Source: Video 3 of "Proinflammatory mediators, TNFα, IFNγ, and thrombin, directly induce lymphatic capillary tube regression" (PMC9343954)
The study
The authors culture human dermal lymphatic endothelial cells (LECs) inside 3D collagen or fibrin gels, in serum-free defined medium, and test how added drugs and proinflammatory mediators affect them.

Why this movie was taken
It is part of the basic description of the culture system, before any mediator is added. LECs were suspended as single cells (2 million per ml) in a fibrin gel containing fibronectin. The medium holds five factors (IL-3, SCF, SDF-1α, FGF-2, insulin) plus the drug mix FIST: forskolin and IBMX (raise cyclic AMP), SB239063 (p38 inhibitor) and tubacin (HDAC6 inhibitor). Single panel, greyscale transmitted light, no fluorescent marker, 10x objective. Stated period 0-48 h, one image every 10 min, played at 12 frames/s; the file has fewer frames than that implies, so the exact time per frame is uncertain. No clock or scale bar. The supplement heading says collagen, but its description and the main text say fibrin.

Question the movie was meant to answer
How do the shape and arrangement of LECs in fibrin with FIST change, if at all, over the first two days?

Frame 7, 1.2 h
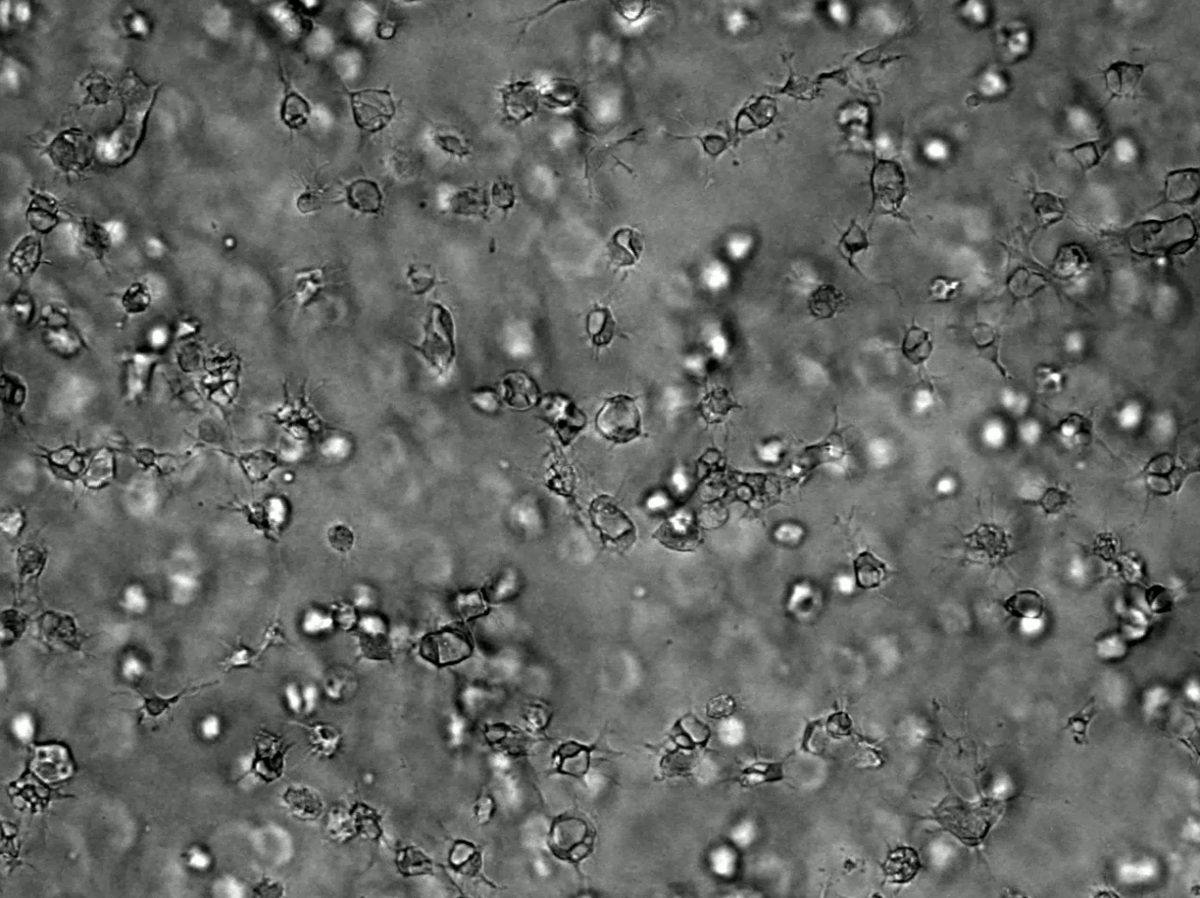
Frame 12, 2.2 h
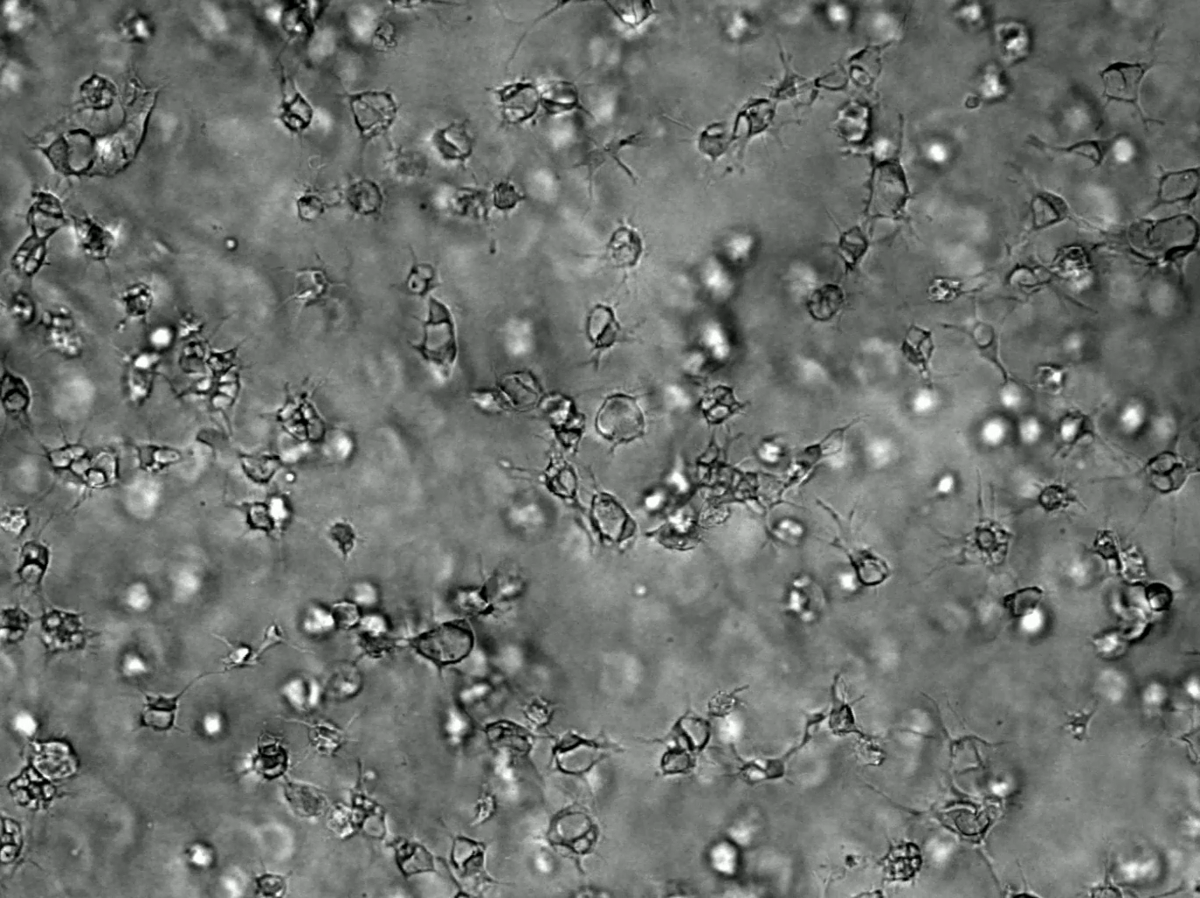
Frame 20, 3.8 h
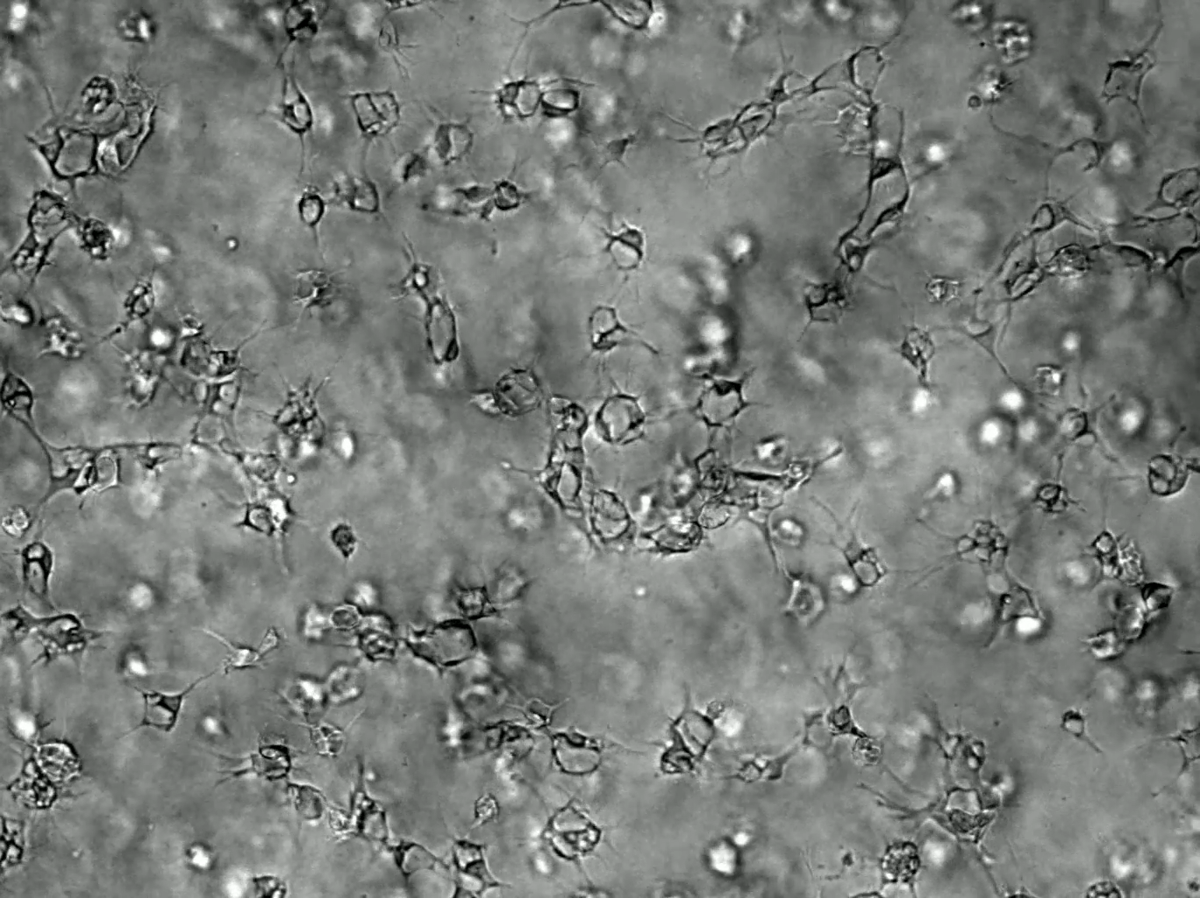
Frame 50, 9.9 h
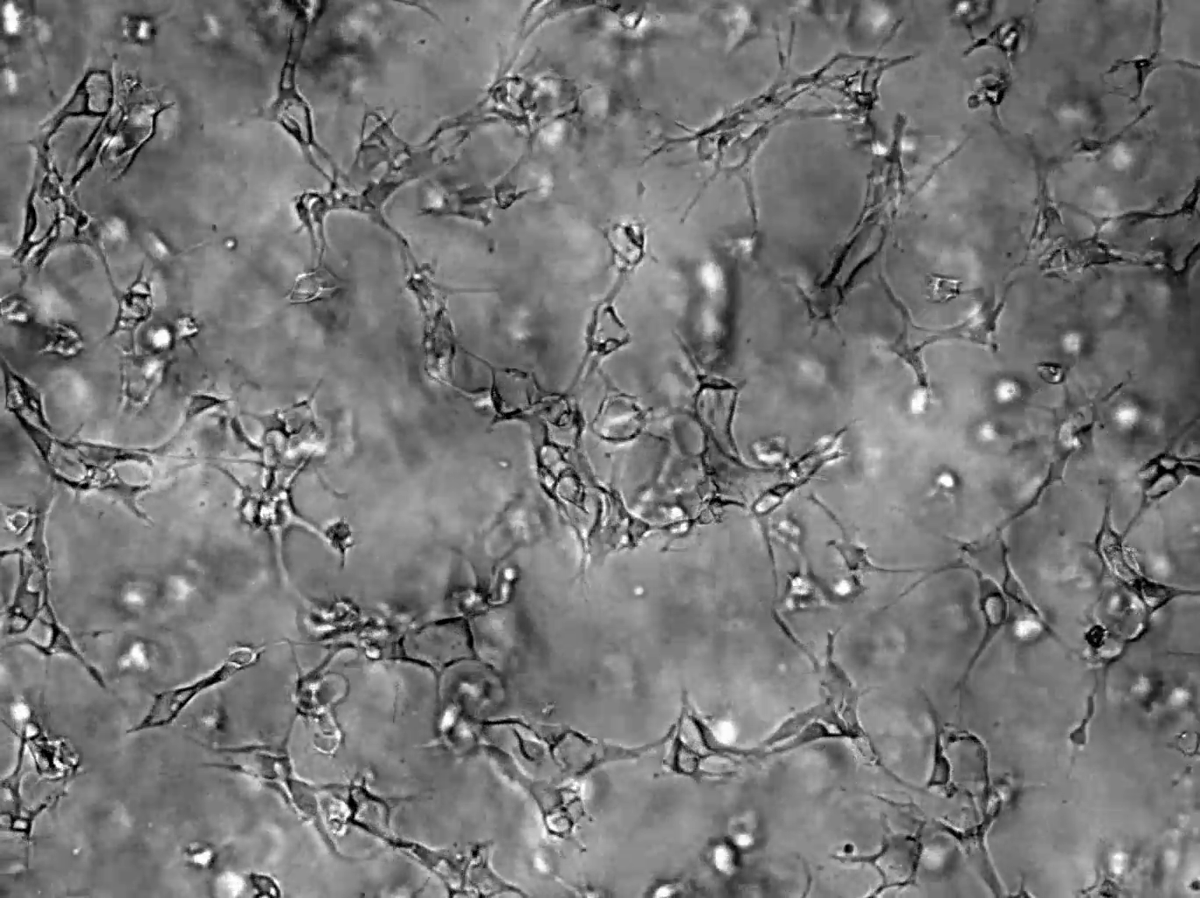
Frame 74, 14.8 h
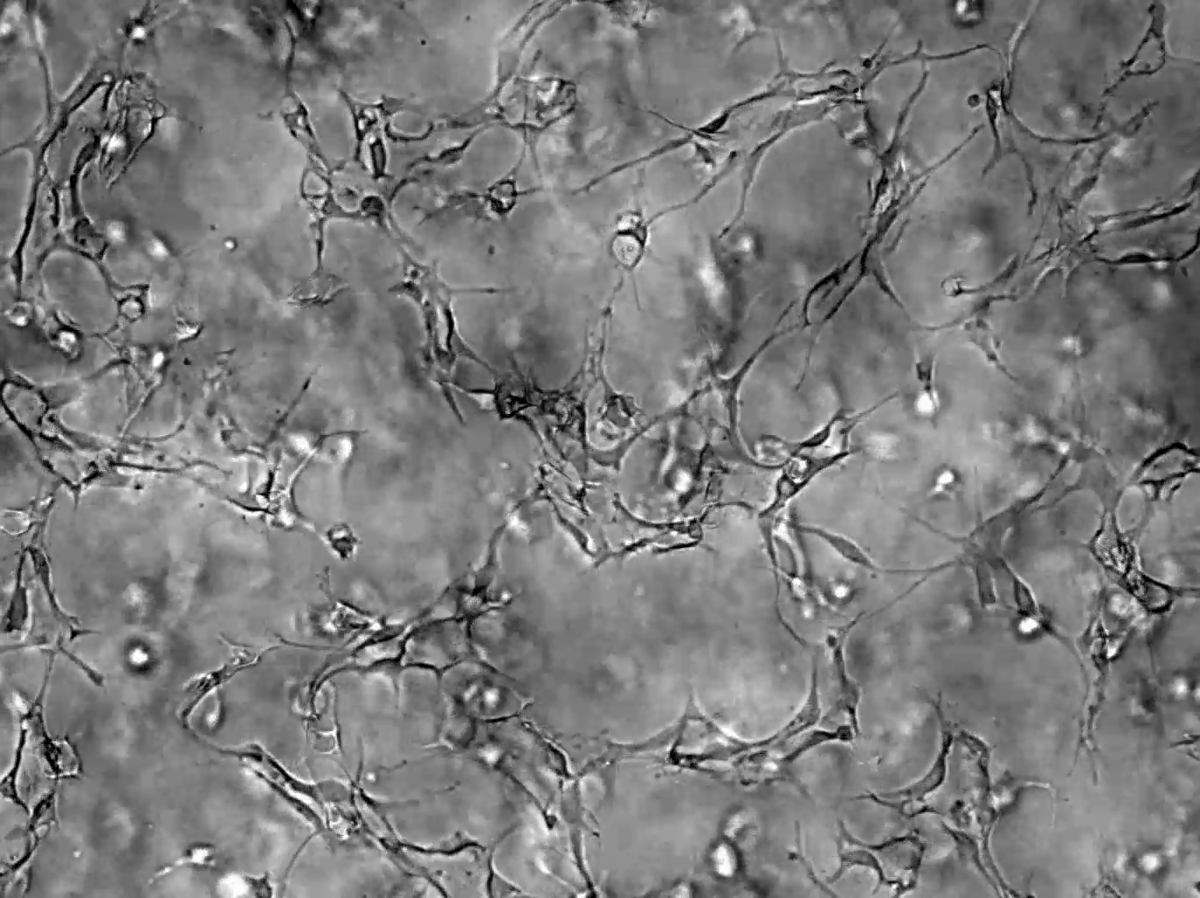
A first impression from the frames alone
A nearly synchronous wave of chamber formation comes before, and fades during, elongation. Seen: many cells in separate parts of the field gain clear, sharp-walled chambers within about 1-4 h, often before stable cords, and most wide chambers narrow or disappear by about 15 h. From the earlier comparison, few large chambers form without FIST. Inference: the timing suggests a cell-autonomous response to embedding plus drugs, such as macropinocytosis, which could store membrane later used for elongation. It need not be an early lumen. Simple fluid swelling under raised cyclic AMP is another possibility.

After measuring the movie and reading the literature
Most lymphatic cells vacuolate early, then diverge
In fibrin with the drug mix, about 30 of 35 followed lymphatic endothelial cells showed clear vacuoles within the first few hours, but most rounded vacuoles were gone later and only 4 of 24 followed sites clearly became wide tube-like spaces.

The tests that would settle the mechanism (dextran uptake, single drugs, macropinocytosis block, live z-stacks) cannot be run on this material, and one test I could run went against my first reading. I had said that the early chambers mostly fuse into lumens. Counting 24 chambered sites, only 4 clearly became parallel-walled, tube-like spaces. Seven ended as broad areas I could not classify, 3 kept a rounded or angular chamber at frame 74, 7 lost it in view and 3 left view or focus.

The early phase itself is well supported in this movie. Among 35 cells chosen by sharpness in frame 1, about 27 showed a walled chamber by frame 15 and about 30 by frame 28. A shuffled patch test gave 1, 10, 7 and 5 of 12 at frames 1, 15, 30 and 74, against 0, 0, 0 and 2 without FIST, and 1, 1, 3 and 4 in collagen with FIST. Each condition is one movie, my blinding was partial, and patches are not replicates, so the link with FIST is a comparison of movies and not proof of cause. Drift is small, but near-duplicate frames make the clock approximate. Onset is spread over several nominal hours and may begin before frame 1, so 'synchronous' is loose.

The first reader's statement that wide chambers narrow or disappear by about 15 h is therefore largely right for rounded chambers. What happens next differs between cells. One cell lost a large chamber between frames 43 and 50 and became a spindle. In the upper-left group, walls between chambers vanished and a long space followed. Another string narrowed and then became wide again. These images cannot show whether a late space is the same compartment as an early vacuole.

The best fit is the known vacuolation of endothelial cells in 3D gels, contributing to lumens in some places and collapsing in others. The source paper names intracellular vacuolation and lumen development in this movie. Its figures of fibrin cultures are all at 72 h, and its schematic has no vacuole stage. Lymphatic vacuoles coalescing into a lumen are described from fixed tissue, early vacuole counts exist for blood endothelium, and vacuoles are known to grow, shrink and disappear.

What remains new is small: a time course and a mixed fate count in live lymphatic cells. A membrane store for spreading, or cyclic-AMP-driven swelling, gains some room from the collapsing cells, but neither chamber volume nor cell length was measured. The cause is untested.

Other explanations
1. Transient membrane store used for spreading, largely separate from lumens (first reader). About 13%, raised from 7% by the fate count. For: 7/24 collapse in view; row 16 becomes a spindle after collapse; narrowing with long protrusions at frames 43-50. Against: 4/24 become tube-like; isolated row 25 keeps its chamber to frame 88. Membrane area and cell length against chamber volume were not measured, so the storage role is untested. Macropinocytic origin itself is not a rival to lumen formation.
2. Swelling or drug vacuolation under raised cyclic AMP, unrelated to lumens. About 9%. For: 17/24 v 0/24 with and without FIST, and reversal in many cells. Against: tube-like ends at 4/24. It could also add to vacuole growth. No single-drug movie exists.
3. Gel holes or gaps between cells. About 2% for early chambers, which begin inside single cells; a real concern for late round spaces, which is why 7/24 stay uncalled.
4. Focus or brightness artefact. About 1%; focus could still account for 1-2 of the lost sites.

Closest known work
Nearest: PMC9343954 (source, opened): names LEC intracellular vacuolation and lumen development in this same movie. Left as new: the early time course (1, 10, 7, 5 of 12) and the mixed fate count.
PMC3141733 (passages opened): lymphatic endothelial cells vacuolate and vacuoles coalesce into a luminal cavity, beside intercellular spaces. Differs: fixed ultrastructure, no live imaging, alignment drawn before vacuolation, no FIST.
PMC7307772 (passages opened): blood endothelial cells in 3D; vacuoles scored at 6 h, lumens at 24 h; Rac/Cdc42, Src, Rab/Ral required; vacuoles fuse into the luminal membrane. Same early timing, other cell type.
PMC5598984 (passages opened): vacuoles as intermediates fusing along acetylated microtubules; cites integrin-dependent vacuolation in fibrin.
PMC3899873 (passages opened): states that vacuoles fuse, grow, shrink and disappear and take up medium label, so transient loss is also known.
PMC1876924: tried, not in the open collection.

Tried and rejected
My first version said chambers mostly fuse into lumens, based on three chosen groups. The 24-site count does not support 'mostly': 4/24 clear. That claim is withdrawn.
The automatic closed-ring counter returned 0-5 objects per frame, gave no early peak, and missed most chambers visible in frame 20; it failed its positive case and is not used.
Video 10 does not bear on onset. The first image-stack read ran out of memory. Searches on cyclic AMP and HDAC6 surfaced no single-drug LEC vacuolation study in titles and openings; not proof of absence.
'Vacuoles before stable cords' was not counted and is not claimed.

